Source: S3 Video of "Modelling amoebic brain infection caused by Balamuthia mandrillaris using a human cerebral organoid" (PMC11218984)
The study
The authors grow cerebral organoids from human induced pluripotent stem cells (line MUSli001-A), coculture them with trophozoites (the vegetative stage) of the amoeba Balamuthia mandrillaris, strain KM-20, isolated from a patient's brain biopsy, and examine how the amoebae and the organoid tissue behave. They also use the coculture to test drugs.

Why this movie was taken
It is part of the basic description of the coculture, complementing fixed sections and fluorescence images with a live view. Organoids were about 60 days old when trophozoites were added, in organoid maturation medium. It is live imaging under an inverted light microscope, a single view; no fluorescent markers are mentioned for this movie and no drug treatment is stated. The text cites it alongside snapshots from day 11 of coculture, but the caption gives no day, so the age is unsure. Frame interval, duration in real time, magnification and scale are not stated, and no clock or scale bar is visible in the frames supplied.

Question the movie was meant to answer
Where are the trophozoites relative to the organoid, and what are their shape and activity there?

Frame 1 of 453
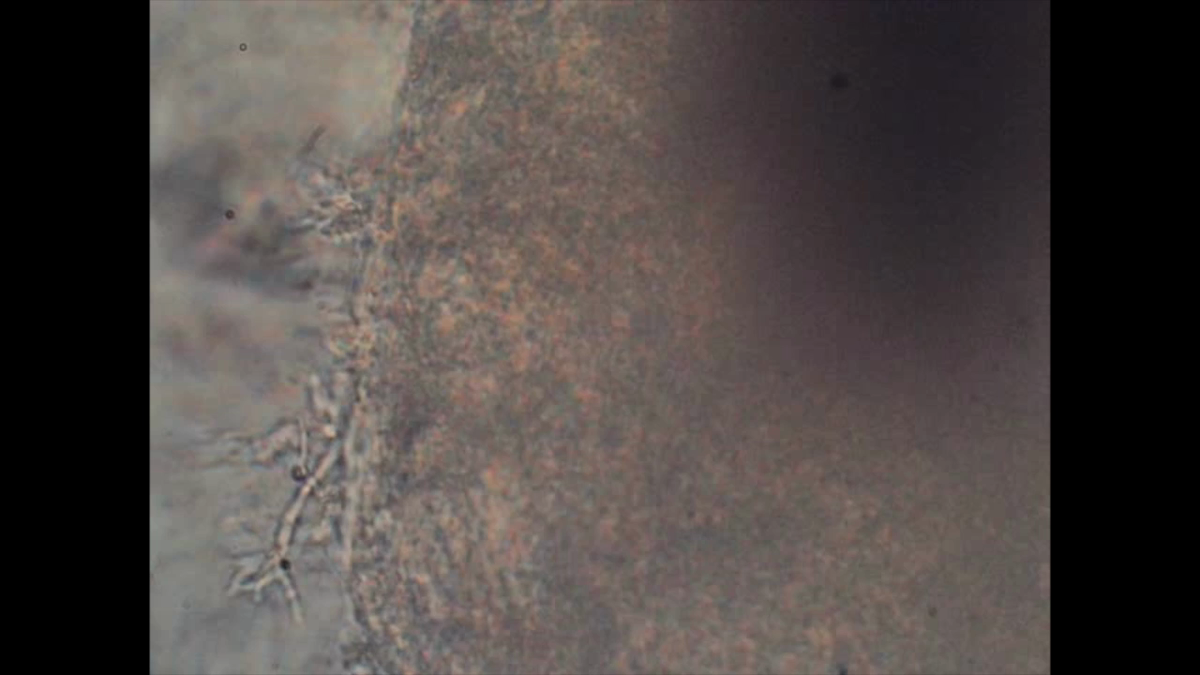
A human cerebral organoid, a ball of neural progenitors, neurons and glia-like cells grown for about 60 days, is sharing medium with *Balamuthia* trophozoites, the feeding and crawling stage of the amoeba. In other work, trophozoites extend branching, actin-driven pseudopodia, attach to host cells and matrix, and feed by ingesting cell material and releasing degrading enzymes. The coculture tests how they meet intact, three-dimensional human neural tissue, which has no blood vessels or circulating immune cells to interfere.

Here the amoebae are gathered at the organoid's outer border. The clearest one, probably a single trophozoite, stretches a long trunk outward from the surface and splits at its far end into several thin fingers; neighbouring bodies, some also branched, crowd the same margin. Such extension suggests attached, active cells rather than rounded cysts, although neurites or a chain of overlapping amoebae could mimic part of this outline, and only movement will settle it. The tissue edge still forms a fairly continuous boundary, so I see no obvious breach. Amoebae inside the organoid cannot be excluded, because the tissue is grainy and unlabelled, and its thick interior blocks the light; that darkness alone does not mean dead tissue.

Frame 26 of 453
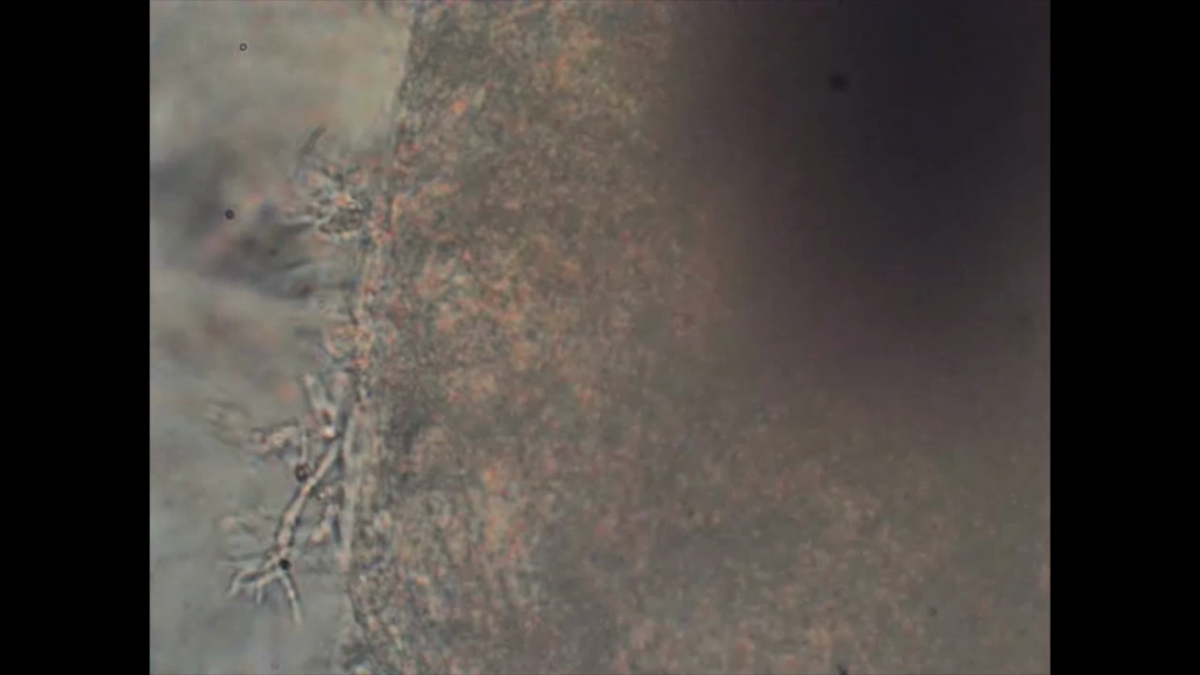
One trophozoite swings a pseudopodium while its large neighbour keeps its pose. The upper amoeba's outer arm first points straight out from the organoid; over the first twenty or so frames it tilts toward the next clump of cells along the border, and its end changes from several faint trailing processes to a blunter, tube-like arm. The swing comes in small successive steps while the tissue grain and the long trunk stay unchanged, so the cell itself is moving. Probably actin assembly pushes out one side of the arm while cortical contraction draws in the other.

The large branched cell keeps the same trunk, fork and finger positions, which fits an arm held out between its adhesions. In the last two or three frames the tissue grain changes texture as well, so small late shifts beside the trunk are probably refocusing and I would not call them movement. A swinging arm makes a neurite unlikely for the upper cell but leaves that alternative open for the trunk. The organoid border holds, with no visible entry or tissue loss.

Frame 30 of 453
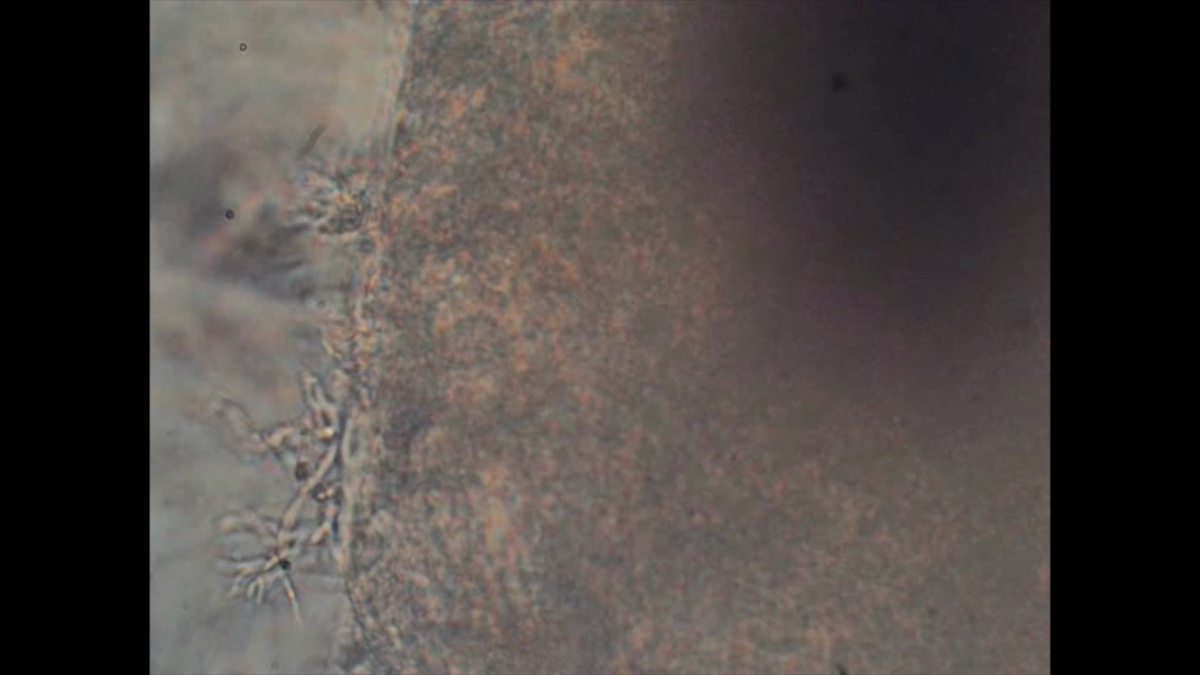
The trophozoites stay attached along the organoid border, and what changes is mainly how much of their branching can be seen. Around the long trunk, fine processes at the forked end and on the neighbouring amoeba become more distinct, and dark granules appear beside the trunk while part of the trunk itself fades. The tips and the main fork hold their places. Because the tissue grain changes at the same time, a shift in focus explains this better than new pseudopodia, although small movements could be mixed in.

If so, the amoebae's arms spread through several depths, and the trunk may be overlapped by other cells or branches, so the single-cell reading is less secure. A branching, three-dimensional shape would give a trophozoite many contact points with tissue or matrix, but feeding is not visible here. Faint rounded outlines now show inside the organoid; these could be tissue structure, and I would not call them invading amoebae. The border remains continuous.

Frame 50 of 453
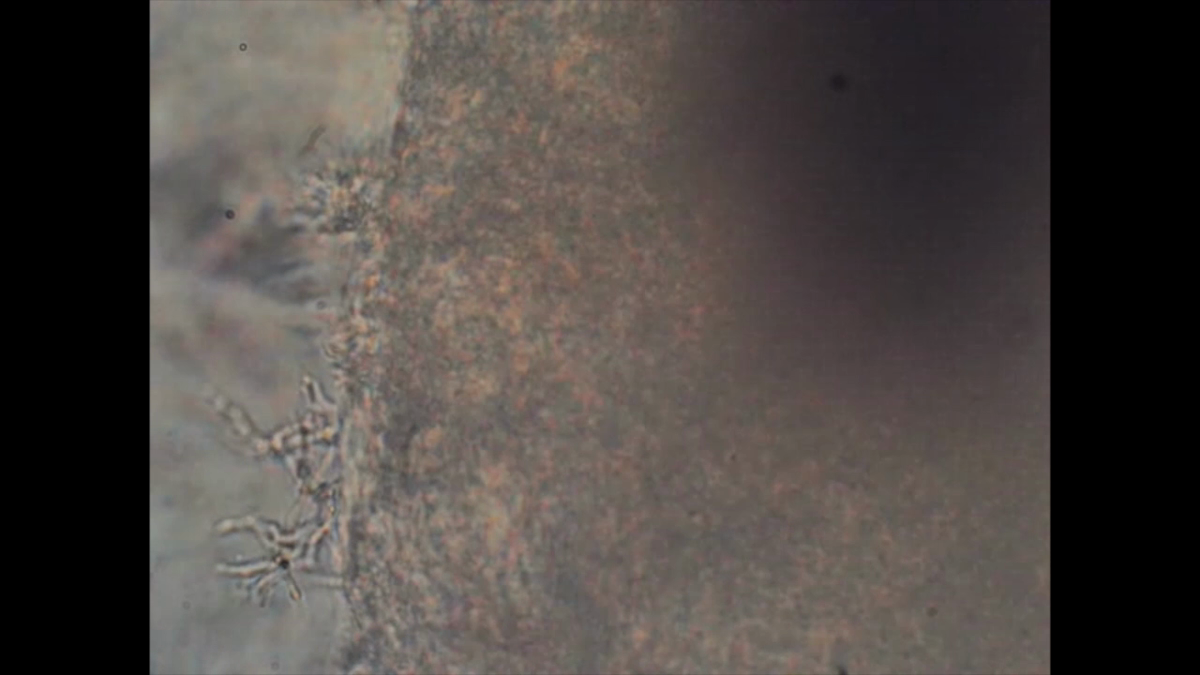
The trophozoites hold almost still until the last few frames, when the view settles at a different depth and shows how their arms are layered. The tissue grain all along the border changes at that same moment, which points to refocusing more than to sudden remodelling. The star-shaped cell around the dark granule now shows two thick outer arms and a sideways process to the tissue edge, but blurred arm tips already lay in the same places before. The long trunk loses its crisp outline and survives as a faint, double-edged band along its old line, so it has not clearly been withdrawn.

The trunk and the star-shaped cell therefore lie at different depths. The trunk may be a separate amoeba, or a fibre, crossing over this cell, which weakens the reading of one long branched trophozoite. The downward finger looks shorter, but its outer part may only be out of focus. Arms spread over several depths would give an amoeba footholds around the curved organoid surface. The border remains continuous, and I see no entry or ingestion.

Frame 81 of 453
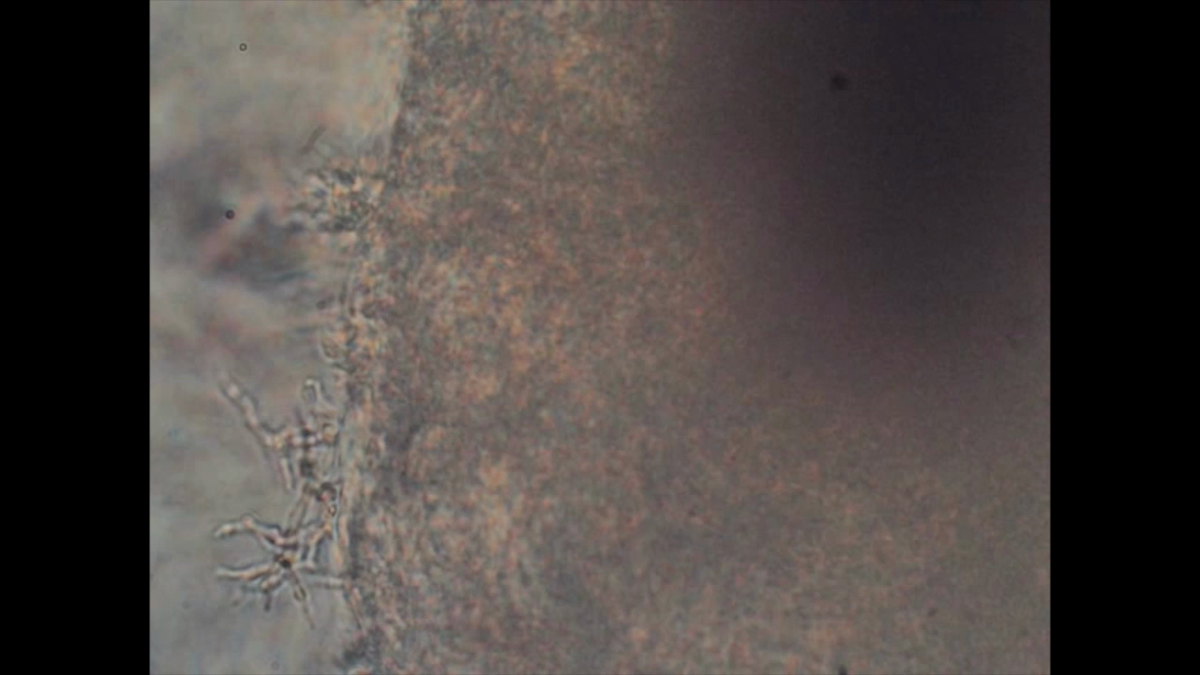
The trophozoites keep working their pseudopodia while their bases stay at the organoid border. The upper amoeba's outer arm first sharpens into a straighter, beaded rod, then at about frame 72 it jumps to a steeper angle in a single step. At the same step a slender process becomes distinct beneath its base. The tissue grain and the border hold still through it, so the arm is moving itself. Cortical contraction against the attached base would swing an arm this way while actin holds its shape.

The star-shaped neighbour changes much less. It keeps its granule, outer arms and sideways tissue contact. The fine outer part of its downward finger comes back into view within the first few frames and then creeps slightly longer; a small rounded swelling sits partway along it.

The two cells move independently, which further weakens the neurite explanation. Neither makes a net advance, and I see no entry, ingestion or loss of tissue; the rounded outline inside the organoid stays put, consistent with tissue structure.

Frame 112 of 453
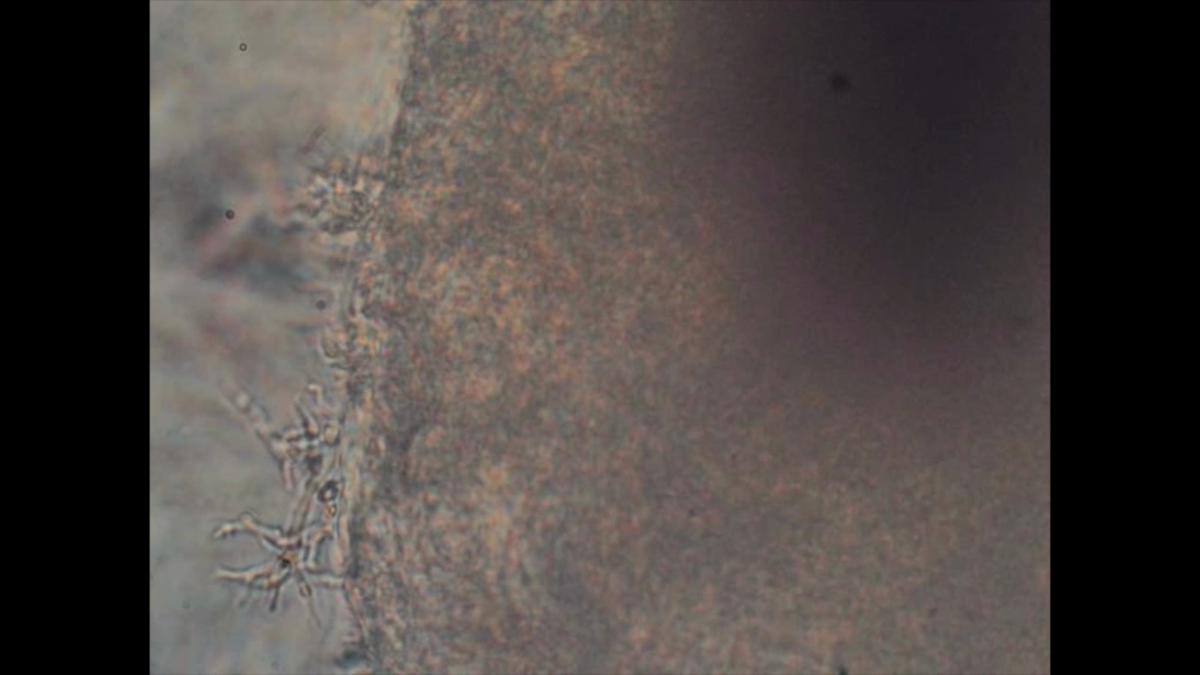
The trophozoites keep their footing on the organoid and make only small adjustments. The upper amoeba's outer arm keeps its angle but gradually loses its outline, leaving the rounded bright spot near its end. Beside the short hooked finger, a slender straight spike rises from the cell body, a new protrusion that actin assembly would explain. The star-shaped neighbour holds its main arms and its sideways contact with the tissue, and its lower finger keeps the small swelling it already had.

The fading arm has probably tilted out of the focal plane and not withdrawn, since its base stays put. The tissue grain keeps its sharpness, so a focus drift of the whole view is unlikely. A swelling that stays at one point on a thin finger could be a vacuole or a pocket of cytoplasm, though neither is resolved.

A ring-like body between the two amoebae becomes clearer, but it could be a vacuole, a rounded cell or debris, so I would not call it ingested tissue. The organoid border holds, with no visible entry.

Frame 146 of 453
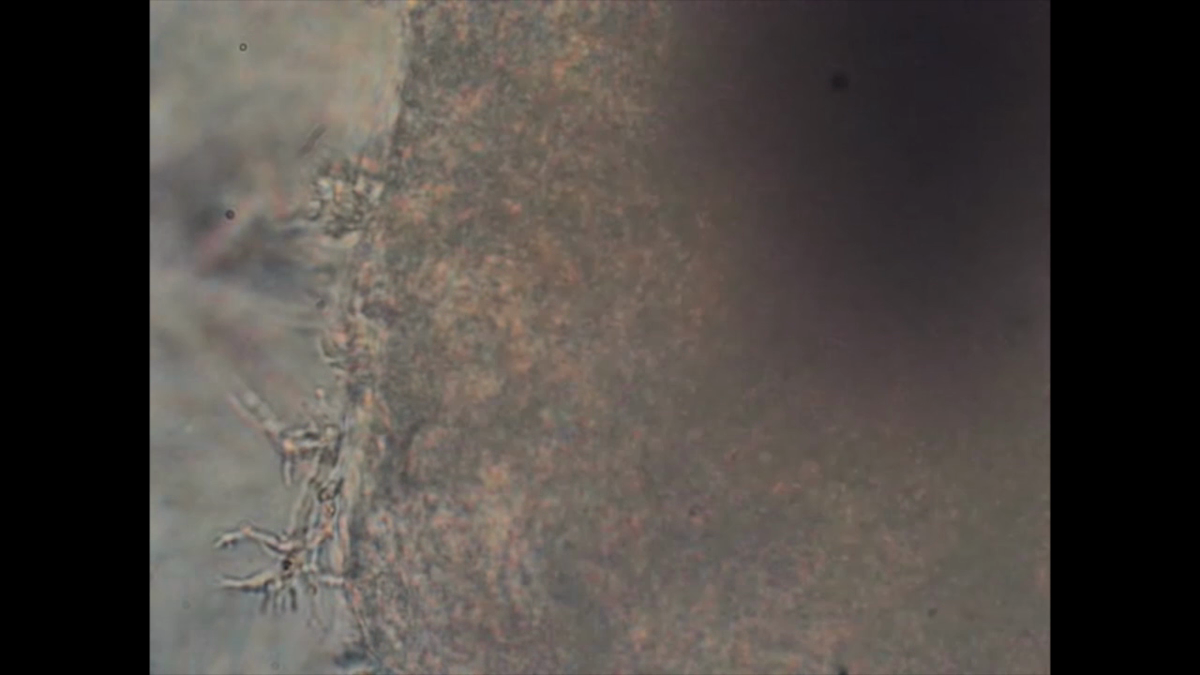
Both trophozoites rearrange while staying attached to the organoid. The upper cell loses its slender spike, and its short hooked finger shrinks early in the interval to a small bright remnant. The cell body gathers into a bar running from the base of the outer arm toward the tissue, with short processes hanging below. A dark granular body beneath it slides about its own width toward the tissue and comes to rest at the border. Cortical contraction probably draws the fingers back and could carry this body along, but it may be a food vacuole, another amoeba or attached debris, so I would not call it uptake.

The star-shaped neighbour keeps its granule, main arms and tissue contact, but beneath its lower arm the irregular fingers reorganise into a comb of about four short, parallel ones. The long finger with the swelling grows fainter without disappearing. The tissue grain is steady, so these are local changes in the cells.

The upper cell's outer arm keeps its angle and stays blurred, and the ring-like body looks narrower but stays between the cells. The amoebae exchange arms without net travel, and the organoid border shows no clear breach.

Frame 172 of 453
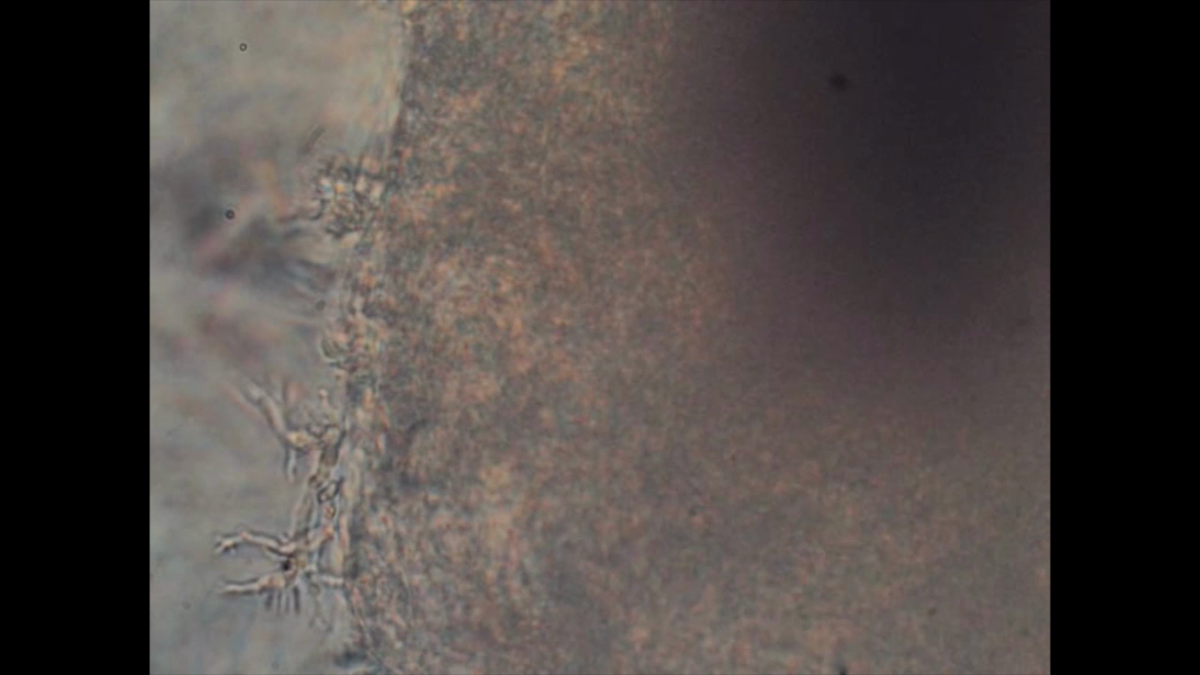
The upper trophozoite reshapes its outer arm into a thicker, forked pseudopodium while its base stays on the organoid. It holds its layout for most of the interval. Late on, the blurred arm gains a firm outline, a short upright branch appears partway along it, and the bar-shaped body becomes a more tapered junction running into the arm. Cytoplasm probably flows from the body into the arm while new actin assembly pushes out the side branch.

The arm may also have tilted back into focus, which would support my earlier view that it had faded without withdrawing. The star-shaped neighbour stays equally sharp and nearly unchanged, so a general focus shift is unlikely to explain the fork. This shows each amoeba remodelling on its own schedule, with quiet spells between changes.

Neither cell travels along the border, and I see no ingestion or breach of the tissue.

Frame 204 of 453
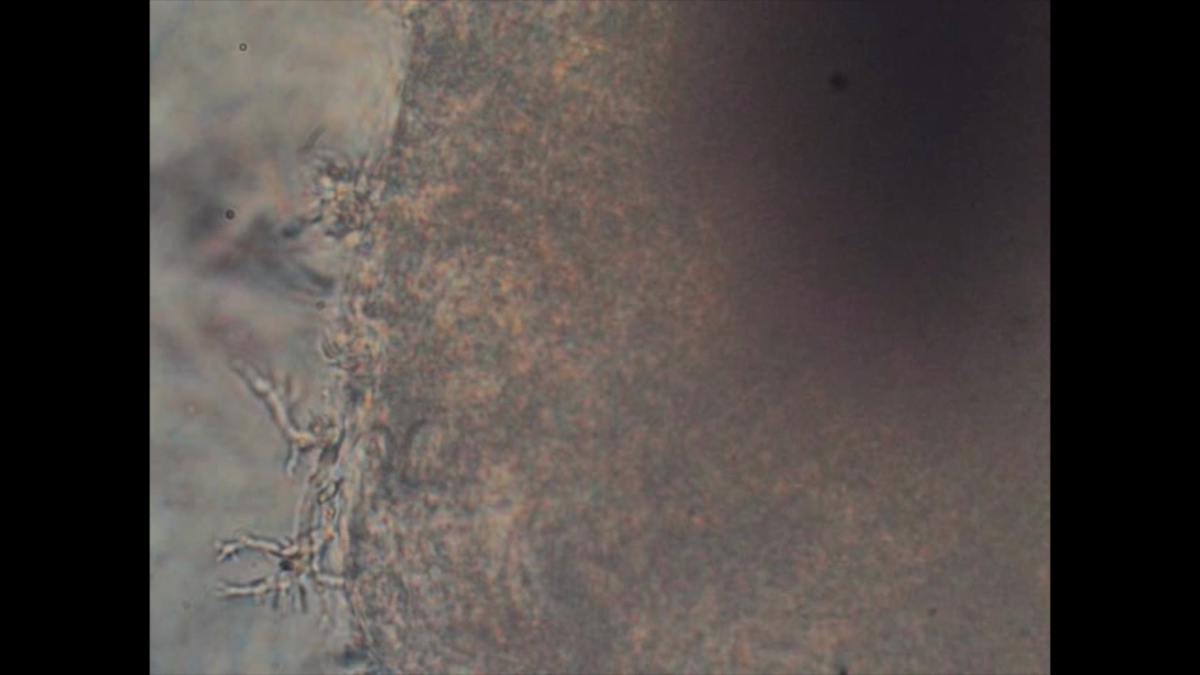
The two branched trophozoites remodel at different moments in this interval. The star-shaped cell goes first: within a few frames of the start it rebuilds its centre, as the dark granule broadens and the root of the lower arm and the junctions toward the tissue edge rearrange. Its two arms keep their outer ends, and some hanging fingers become less distinct. The tissue grain does not change with it, so a focus shift is a poor explanation; cytoplasm has probably been redistributed through its base.

The upper cell moves later, its base still on the organoid. Its outer arm gains a firmer outline and a bright knob at the tip, then at about frame 200 it swings steeper and draws out into a longer, narrower end. Cytoplasm was probably moved into the arm as actin assembled at the tip. The upright side branch persists, which supports a real fork.

The granular cluster farther along the border also becomes active: its outward process gains a dark, blunt end, and fine projections show along its outer edge, which suggests it too contains living trophozoites. Curved outlines just inside the organoid stay in place and do not establish invasion.

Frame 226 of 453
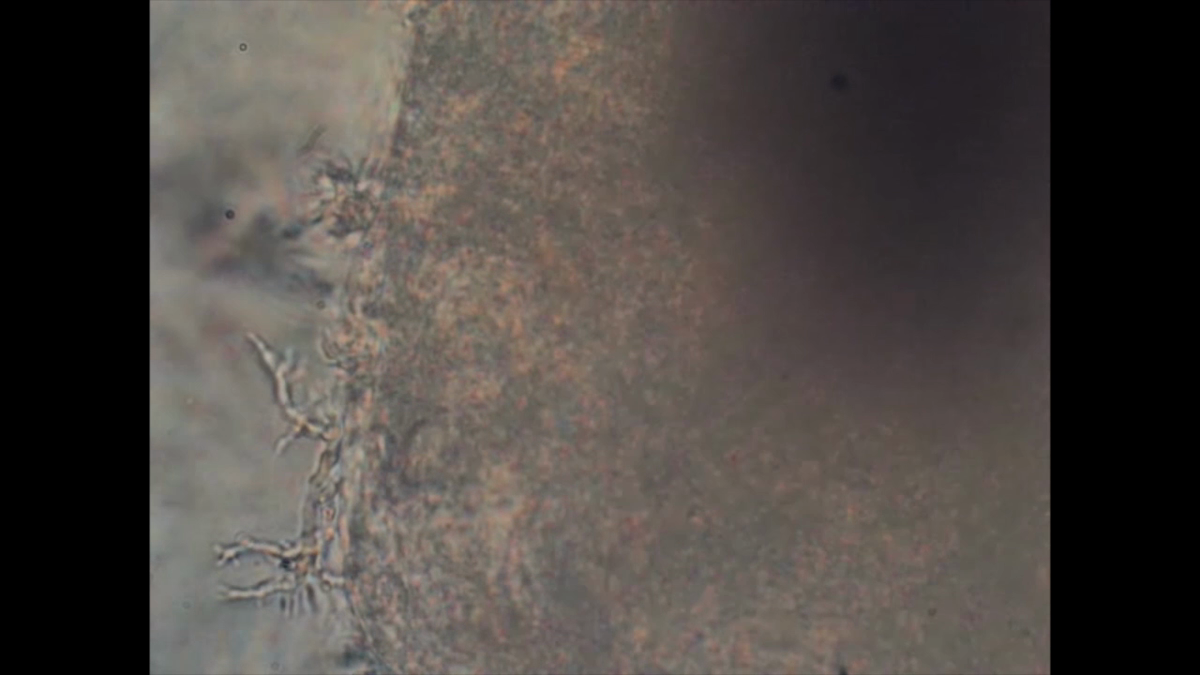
The upper trophozoite swings its outer pseudopodium to a steeper angle and redistributes the cytoplasm at its base, still without leaving the organoid. The granular knot beside the base thins gradually into a slender bridge toward the tissue. The arm straightens and sharpens, then late in the interval it becomes narrower and slightly kinked. Its tip and the short lower finger both end up shifted the same way along the border, so the whole outer part of the cell has probably pivoted or been pulled by cortical contraction against its tissue anchor, rather than grown only at the tip. The side branch now sits closer to the arm's end. Some of the sharpening may come from the arm tilting into the focal plane.

The granular cluster keeps its dark-ended process and shows a clearer fringe of short projections, consistent with active amoebae. The star-shaped cell holds its main arms while its hanging fingers become distinct again and shift slightly; the tissue grain stays equally sharp, so the fingers themselves have probably moved or tilted.

The curved outlines inside the organoid stay in place, and I see no entry or ingestion.

